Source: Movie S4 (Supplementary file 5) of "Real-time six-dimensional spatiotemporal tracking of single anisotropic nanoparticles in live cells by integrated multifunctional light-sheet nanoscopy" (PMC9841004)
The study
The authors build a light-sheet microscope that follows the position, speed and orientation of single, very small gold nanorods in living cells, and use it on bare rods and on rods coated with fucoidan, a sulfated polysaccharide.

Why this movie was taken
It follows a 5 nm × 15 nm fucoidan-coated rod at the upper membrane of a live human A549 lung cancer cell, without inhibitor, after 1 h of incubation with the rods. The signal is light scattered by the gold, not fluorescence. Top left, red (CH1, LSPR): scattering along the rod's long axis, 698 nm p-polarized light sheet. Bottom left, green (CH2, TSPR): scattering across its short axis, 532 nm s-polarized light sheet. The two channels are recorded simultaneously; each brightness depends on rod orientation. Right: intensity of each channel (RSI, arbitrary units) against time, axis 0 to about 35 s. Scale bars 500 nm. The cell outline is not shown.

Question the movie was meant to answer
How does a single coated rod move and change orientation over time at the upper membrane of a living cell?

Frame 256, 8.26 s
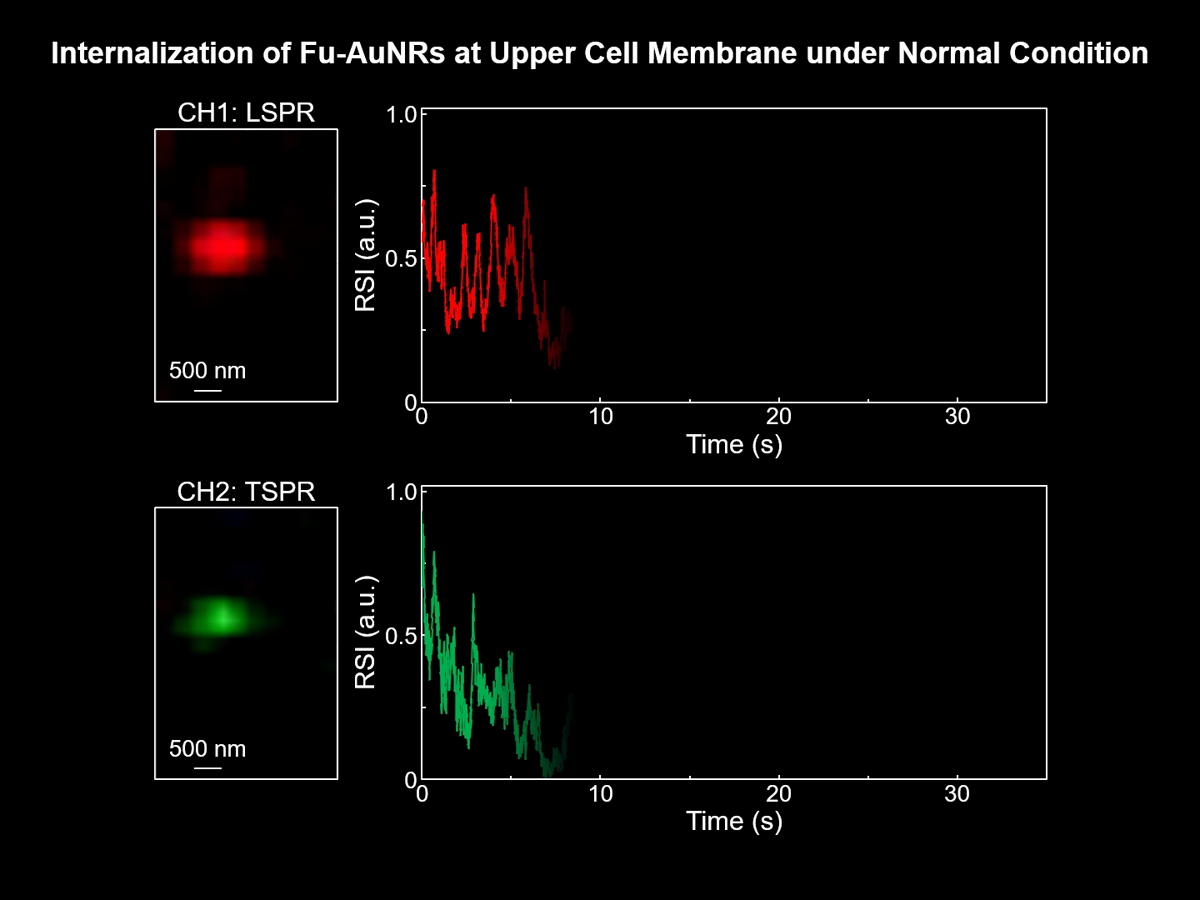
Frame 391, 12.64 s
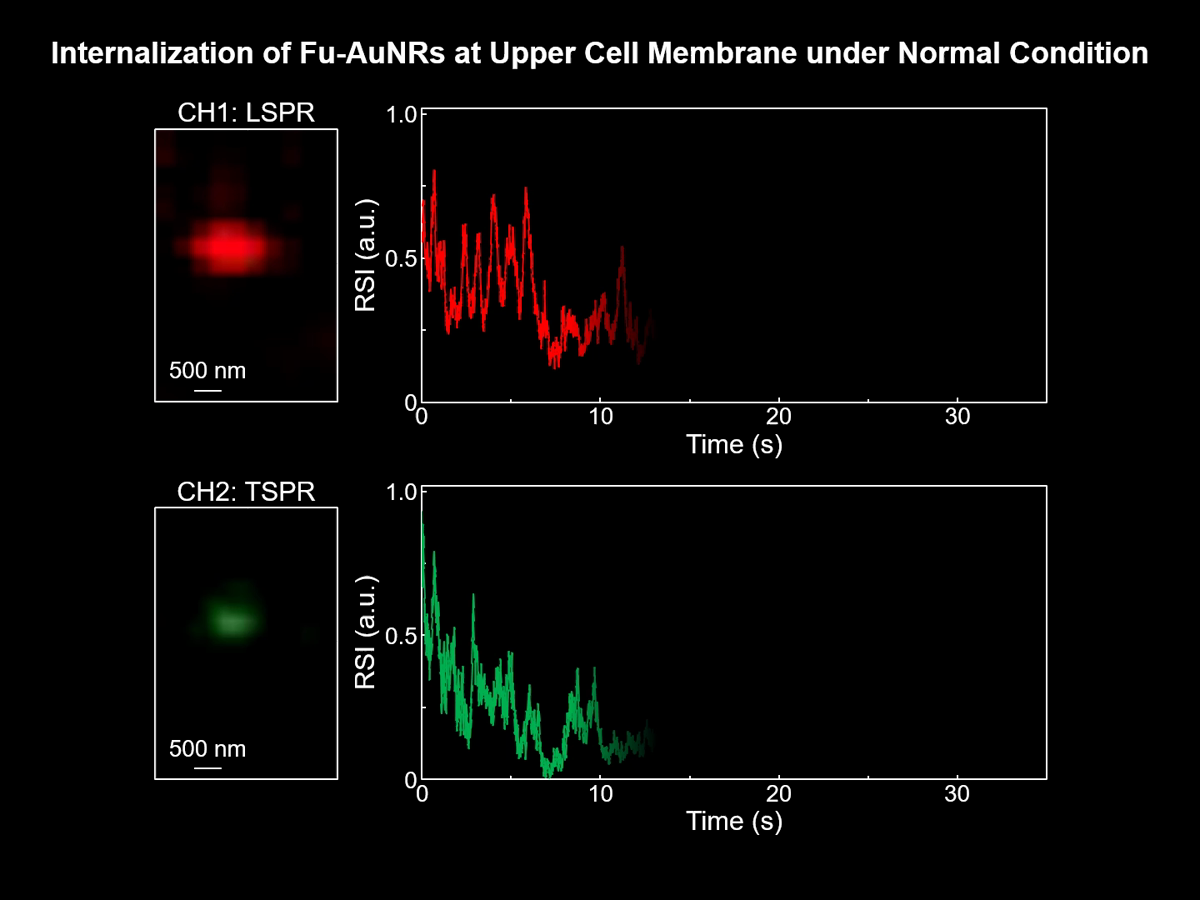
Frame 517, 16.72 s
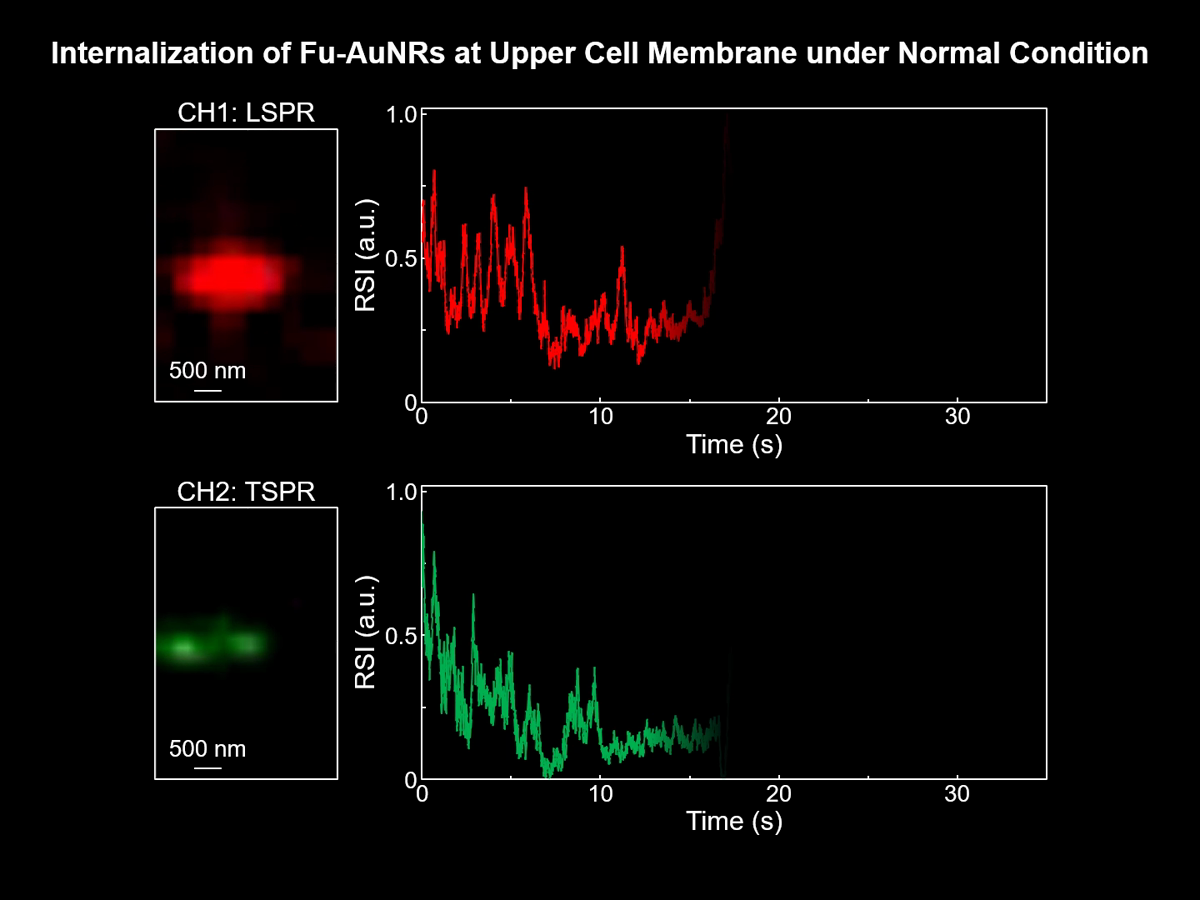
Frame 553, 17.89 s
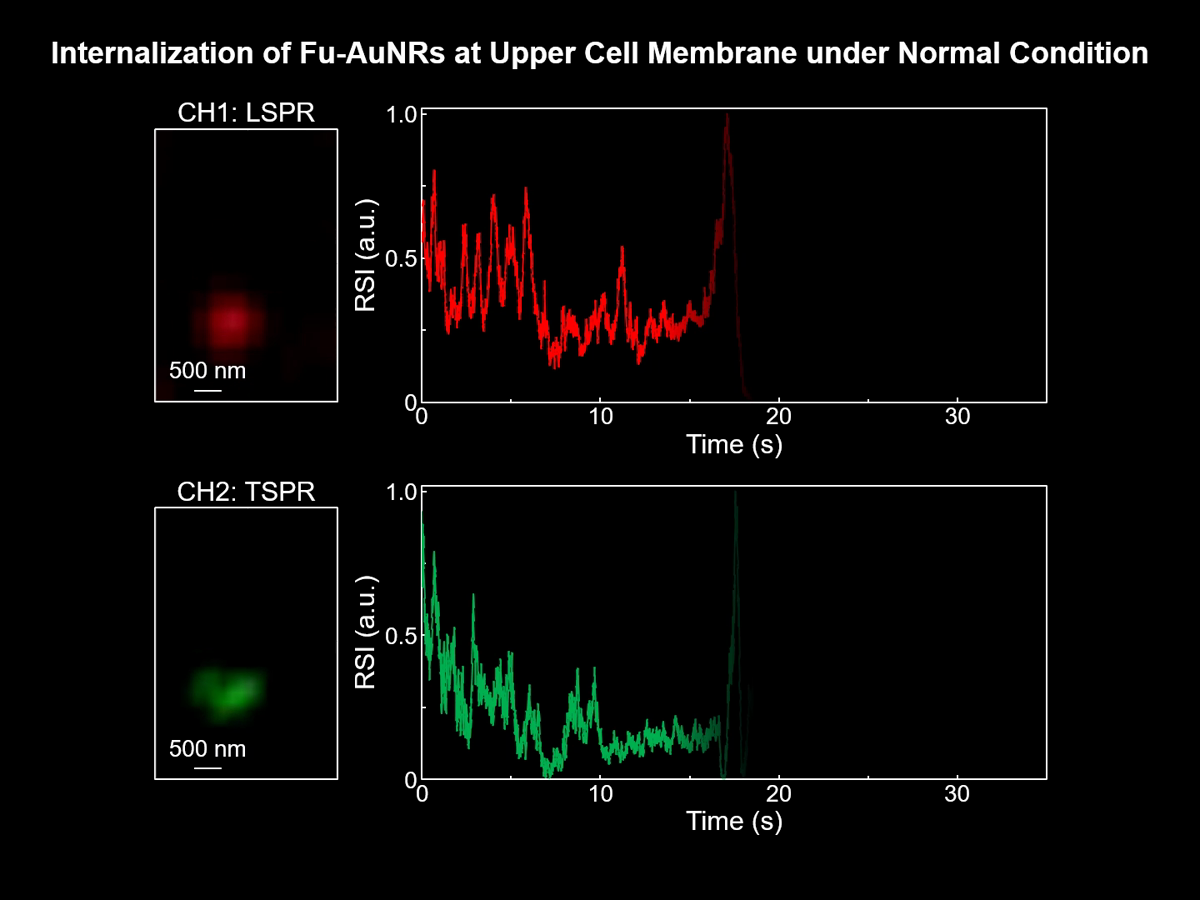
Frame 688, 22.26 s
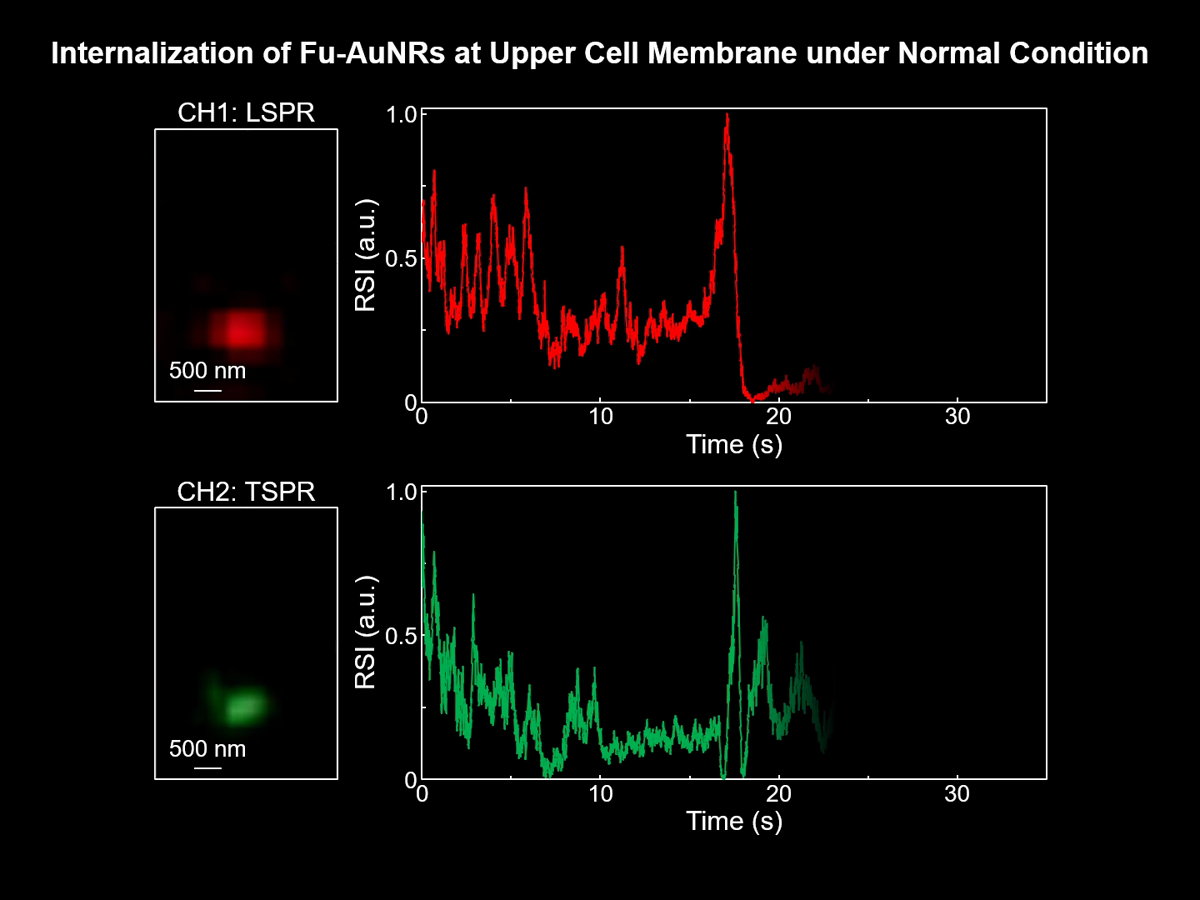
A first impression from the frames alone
The largest LSPR peak occurs while one LSPR spot covers two TSPR scatterers, so it may be a two-body signal rather than one rod turning. Seen: at 16.72 and 16.98 s TSPR resolves two spots. The broad LSPR spot is centred between them, nearer the original rod, instead of on either one. LSPR reaches about 1.0 at this time, TSPR follows with its own maximum as the two spots merge, and LSPR then collapses. Established: LSPR and TSPR brightness read one rod's angle only if a single rod lies in the spot. Inference: the maxima on which the 'large turn' reading rests could be the summed scattering of two objects, or two rods approaching on the same carrier. The apparent sideways return of LSPR at glide onset would then be a centroid artefact, because the rod's own TSPR spot hardly moves sideways.

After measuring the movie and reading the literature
Second green spot joins at the brightness peak
In one event in one movie, a second spot appears beside the tracked gold rod and merges with it in the green channel, which may inflate the green peak, while the red peak is fitted as well by a single source and does not need a second rod.

The limits come first. Unclipped raw frames and bead registration were not available, and this is one event in one movie.

The movie follows what the authors treat as one fucoidan-coated gold rod entering a lung cancer cell from the top. During the fast glide red scattering (LSPR) peaks, green scattering (TSPR) peaks next, and red collapses. The paper reads this as a rod standing nearly upright (83 degrees) as it enters (15, 19). The question is whether a second object spoils that reading.

A second green spot is there. In all ten kept frames from 511 to 529 two spots lie 0.8-1.3 um apart, move down together and then merge (16, 17). In the seconds before, the left spot was at most 16% of the main one (22). The reader's times are about 2% early (13, 16).

The red half of the claim is not supported. The red spot is about 22% of the way from the original rod to the neighbour, not midway (26). When two red emitters keep the green separation and the channel offset is free, the neighbour gets no red light in 10 of 10 frames, like a mirror control (41). In Movie S5 none of the 25 brightest red frames has a second green spot nearby (41). Some results go the other way. With the offset limited to 10 px the neighbour takes 3-22% of the red in six of ten frames (41), and a fixed offset gives up to 38% (26). About half the red rise occurs while both spots are present (13). The red spot is a little wider than brightness alone predicts (35), and its leftward drift is unexplained. With clipping and 0.33 um blocks, a minor red contribution remains possible.

The green half survives in weaker form. The plotted green trace follows the right-hand spot (r = 0.95) and ignores the left one at first, then doubles as the left spot disappears into it (22), while total green light in the panel does not rise (41). Part of that peak may be the neighbour's light, though clipping could hide a real brightening. The neighbour could be another rod, a vesicle, or an optical side-lobe; the movie cannot say. By my estimate even a 100 nm vesicle would outshine a 5 x 15 nm rod in green (26).

In the passages and figures checked, the source mentions no second spot, and it fits one Gaussian per spot (25, 40, 43). Its angle formula turns any maximum of a self-normalised red trace into a high angle (inference from 25), which is a more basic weakness than the neighbour. Bias from overlapping spots is ordinary. The result is a caution about the green-derived angle for about half a second, not evidence that the red turn is false.

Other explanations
1. LSPR maximum is the sum of two rods (first reader): about 12%. For: doublet in time; 3-38% neighbour share when the offset is restricted. Against: 0% in 10 of 10 frames when it is free (41); LSPR begins rising first (13).
2. Two rods on one carrier, with the sum inflating TSPR only: about 15%. For: shared downward motion, merging, total TSPR light not rising (22, 41). Against: no discrete LSPR partner, though that rod could be turned out of LSPR.
3. Second body is an organelle or membrane feature: an identity within the 55%, untested. For: close second TSPR spots occur in 28 of 404 bright S5 frames (41). A quasi-static estimate with assumed sizes and indices gives a 100 nm vesicle about 44 times, and a 200 nm vesicle about 2800 times, the 532 nm scattering of a 5 x 15 nm rod (26).
4. One rod with a structured, aberrated or interfering image: about 13%. For: the lobes move down together; TSPR is often stretched in S3 (27); after 15 s extra spots are nearly all on the left. Against: before 15 s they are on both sides (22); the separation shrinks from 69 to 45 px; the left lobe outshines the main one by up to 4.6 times.
5. Display or compression artefact: about 5%. Clipping and 0.33 um blocks are real, but the gap persists for ten kept frames.
Off-centre LSPR is not special to this event: the LSPR-minus-TSPR x offset runs from -8.1 to +15.1 px (binned medians) when TSPR has one peak (26).

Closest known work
Nearest opened: the source, PMC9841004. Same traces, read as one rod. Left as new: a second TSPR spot merges with the tracked one during the peak.
PMC5638882 (opened at selected passages, 36): 5D tracking of larger transferrin-coated gold nanorods in A549 cells; same active / quiet / active sequence, and it separates rotation from z motion. No overlapping-spot case in the passages read.
PMC9767927 (abstract only, 28): polarized scattering from kinesin-coated nanorods gives rotation; not in cells.
PMC3236302 (abstract only, 37): dark-field scattering images of gold nanoparticles and of vesicles in cells; supports vesicles as visible scatterers.
PMC12371884 (abstract only, 37): speckle and parasitic interference in interferometric scattering; a lead for rival 4.
That overlapping emitters bias intensity and position is established knowledge.

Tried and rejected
- Moment widths of LSPR: driven by clipping; replaced by fits that ignore clipped pixels, whose flux correlates 0.96 with plotted LSPR (21).
- Panel-to-curve lag: an apparent 0.35 s lag went away after rescaling the clock (16).
- Free two-emitter LSPR fits: also find a companion where there is none (21).
- Fixed-offset fits alone (26): the channel offset drifts, so repeated with a free offset and a mirror control (41).
- Brightness-linked sideways LSPR shift: r = -0.01 over 0-6.5 s (35), so the drift stays unexplained.
- S5 counts: 436 of 531 had counted the scale-bar text (35); 58 of 404 after masking included spots up to several um away (39); 28 of 404 lie within 1.5 um (41).
- Raw data and bead registration: not available.

